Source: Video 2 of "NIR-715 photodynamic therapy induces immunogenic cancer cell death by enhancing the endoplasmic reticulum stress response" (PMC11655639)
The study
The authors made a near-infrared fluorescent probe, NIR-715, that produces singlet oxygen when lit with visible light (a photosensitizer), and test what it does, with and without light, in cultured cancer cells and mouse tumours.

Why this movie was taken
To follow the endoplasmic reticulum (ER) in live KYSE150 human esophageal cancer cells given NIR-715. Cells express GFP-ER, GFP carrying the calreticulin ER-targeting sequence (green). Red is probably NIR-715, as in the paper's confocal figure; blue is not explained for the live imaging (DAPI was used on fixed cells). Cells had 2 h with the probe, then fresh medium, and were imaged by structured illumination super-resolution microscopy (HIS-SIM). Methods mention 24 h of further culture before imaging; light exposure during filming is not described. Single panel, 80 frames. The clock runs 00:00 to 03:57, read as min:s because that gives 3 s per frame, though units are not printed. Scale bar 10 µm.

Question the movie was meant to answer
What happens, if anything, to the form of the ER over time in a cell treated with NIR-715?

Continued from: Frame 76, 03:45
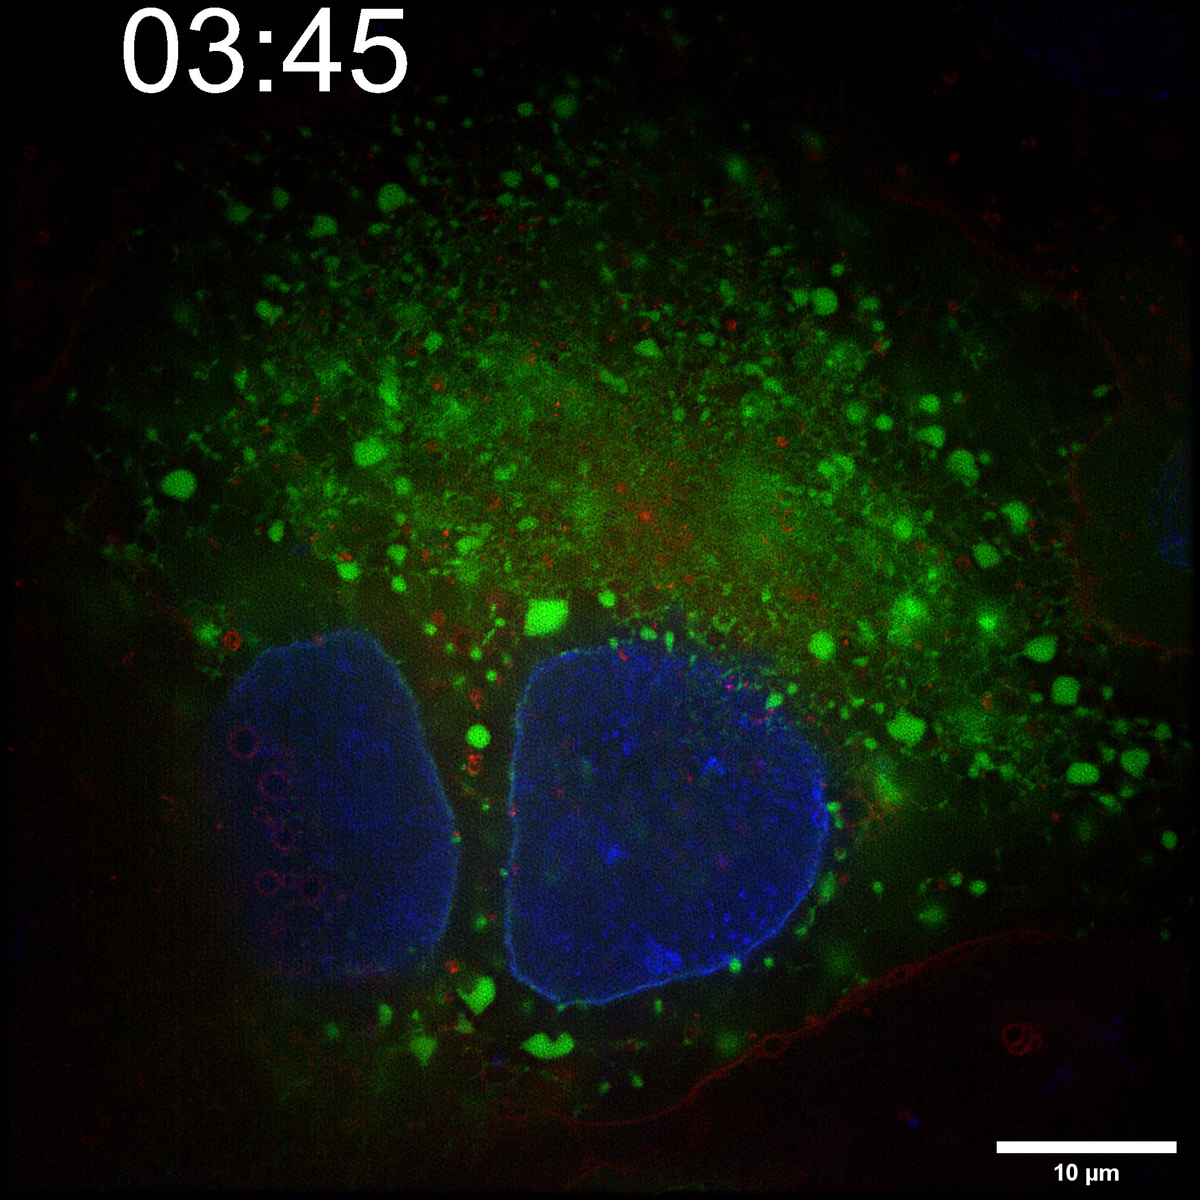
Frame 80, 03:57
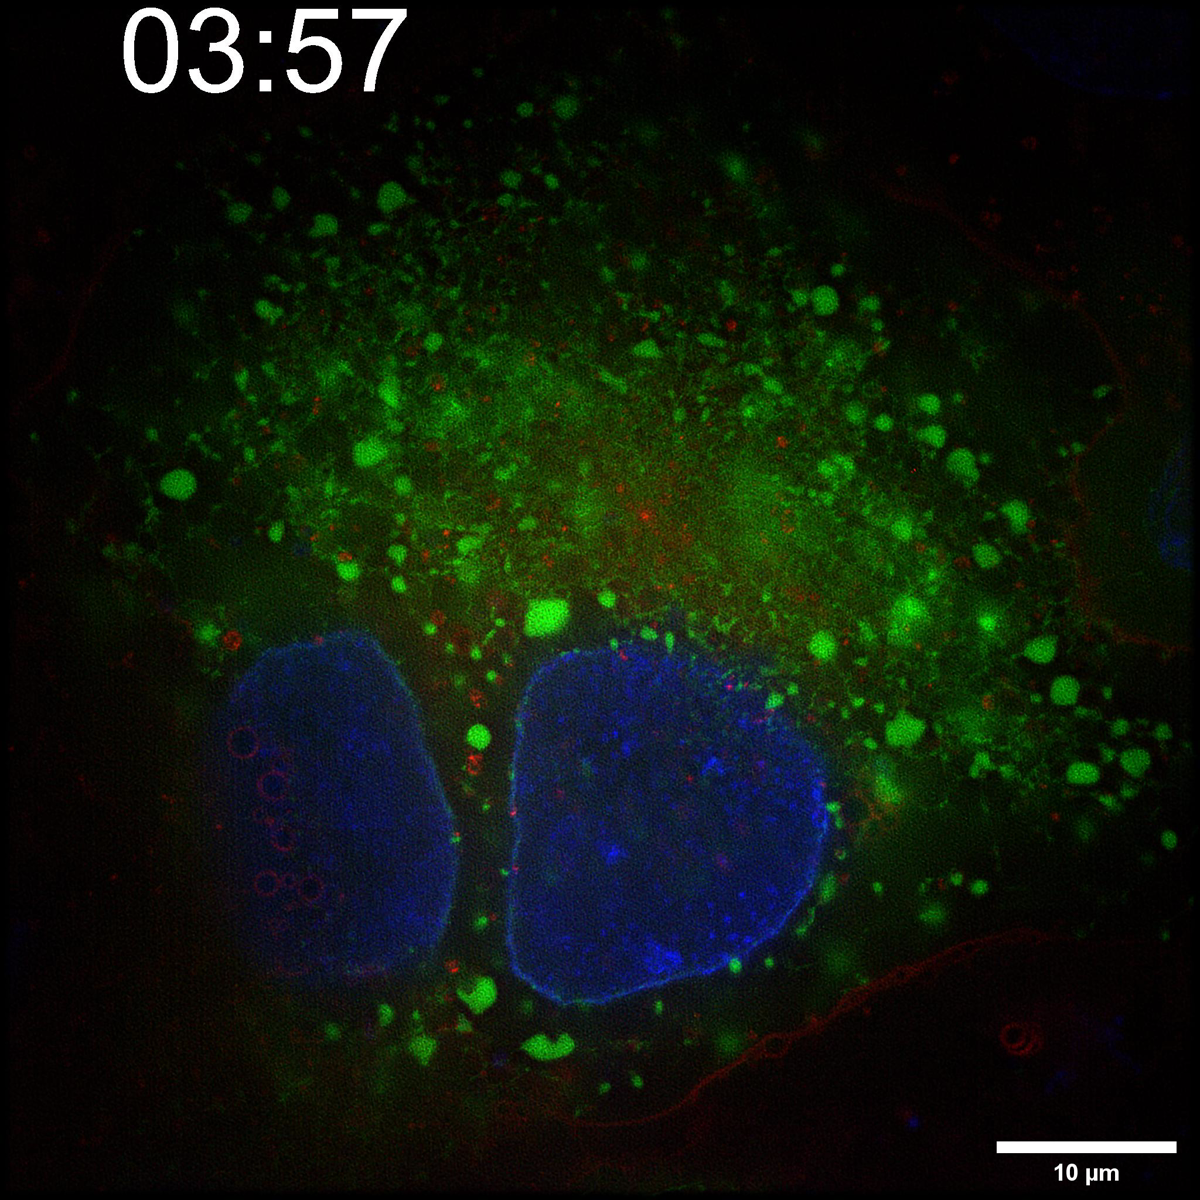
The ER ends the movie swollen and mostly broken up, with its conversion now very slow. Over these 12 s the large swellings keep their places and almost keep their sizes, including the crescent-shaped one beneath the nuclei, and no polygons re-form. The big one above the cleft is about 2.3 µm across and the one in the cleft about 1.3 µm, each only about 0.05 µm wider than at 03:45. Short residual strands persist between beads. GFP-ER dims slightly, more likely by bleaching than by further loss. Much of the lumen that can drain has probably done so, though slow growth continues.

The larger nucleus's far side and base hold, but the cleft still widens by roughly 0.1 µm, so the shrinkage has slowed without clearly stopping. The bleb remains as a faint, blurred DNA-dye bump projecting into the ER. The largest probe-lined ring over the smaller nucleus reaches about 1.7 µm, so that compartment is also still swollen.

In this cell the ER stayed largely tubular for about 110 s, then beaded and swelled without recovery. That delay fits accumulating photo-oxidation, but proving NIR-715 responsible needs probe-free and low-light controls. The movie doesn't show cell death.

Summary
The ER is one continuous membrane compartment, and in this apparently binucleate KYSE150 cell luminal GFP-ER shows it as tubules joined at junctions, a dense central meshwork and two nuclear envelopes. In other cells, shaping proteins, atlastin fusion and microtubule motors maintain such a web. Here it stayed connected and kept remodelling until about 01:42, with at most slight beading. By about 01:57, and clearly by 02:12, its lumen gathered into beads while the tubules between them thinned. From 02:42 to 03:12 the polygons disappeared and the beads grew into rounded swellings up to about 2 µm across. They enlarged mainly in place, probably by drainage from tubules or water entry. From 03:15 to 03:57 the change slowed, and the network did not rebuild. The ER was not alone: a bud on the larger nucleus opened abruptly into a 2 µm bleb at about 00:30, both nuclei drew in from about 01:00, widening their cleft, and probe-lined vesicles swelled from about 01:30. The delayed onset of beading suggests that damage accumulated to a threshold, plausibly through singlet oxygen made by NIR-715 under the imaging light.

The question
In this treated cell, the ER changes from a fine tubular network into large, mostly separate-looking swellings within about two minutes. The movie answers the question of form clearly: compare 00:00 and 01:30 (network), 02:12 (beading), and 03:12 and 03:57 (swellings). It answers only partly whether the ER is truly fragmented, because short strands and unresolved necks could still join the swellings. It doesn't answer whether NIR-715 is the cause. There is no probe-free or low-light control, illumination isn't described, and the presumed probe signal is brightest in endosome-like bodies, with any ER-bound fraction unresolved. Brightness also can't be compared across 01:42 or 03:15, where several signals step at once. One cell can't show how common the response is, or whether the cell dies.

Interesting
1. The nuclei draw in before the ER clearly beads. The base of the larger one has retreated by about 0.3 µm at 01:00 and 0.8 µm at 01:39, and its width ends roughly 15% smaller. This could mean early water loss or cytoskeletal change; I'm fairly sure the outlines shrink, but not that volume does. Three-dimensional imaging with a volume marker, at different osmolarities, would test it.

2. Rings of presumed NIR-715 over the smaller nucleus become visible by about 01:30 and widen steadily in place, the largest from about 0.7 to 1.7 µm, while vacuoles open beside the larger nucleus and loops form along the border with a neighbouring cell. In the paper's other movie of probe-treated cells, probe-lined folds between cells likewise open into large round loops within about 75–90 s of filming. I'm confident that the rings enlarge but not what they are; swelling endosomes and plasma-membrane vacuoles are likely. Rab5, LAMP1 and fluid-uptake markers in image stacks would help.

3. The larger nucleus's bud turns within about 3–6 s into a round, DNA-poor bleb, which then fills with DNA-dye signal over 30 s. This could be a weak spot in the envelope giving way; I'm sure of the sequence and moderately confident of the herniation. Lamin, envelope and nuclear-import markers would show whether it ruptured.

4. The nuclear envelopes stay continuous while the tubules collapse, although their GFP-ER becomes dotted late. Lamina and chromatin may support them, or tubule curvature may create the weakness; I'm moderately confident of the difference. Lamin depletion and reticulon or atlastin imaging could separate these explanations.

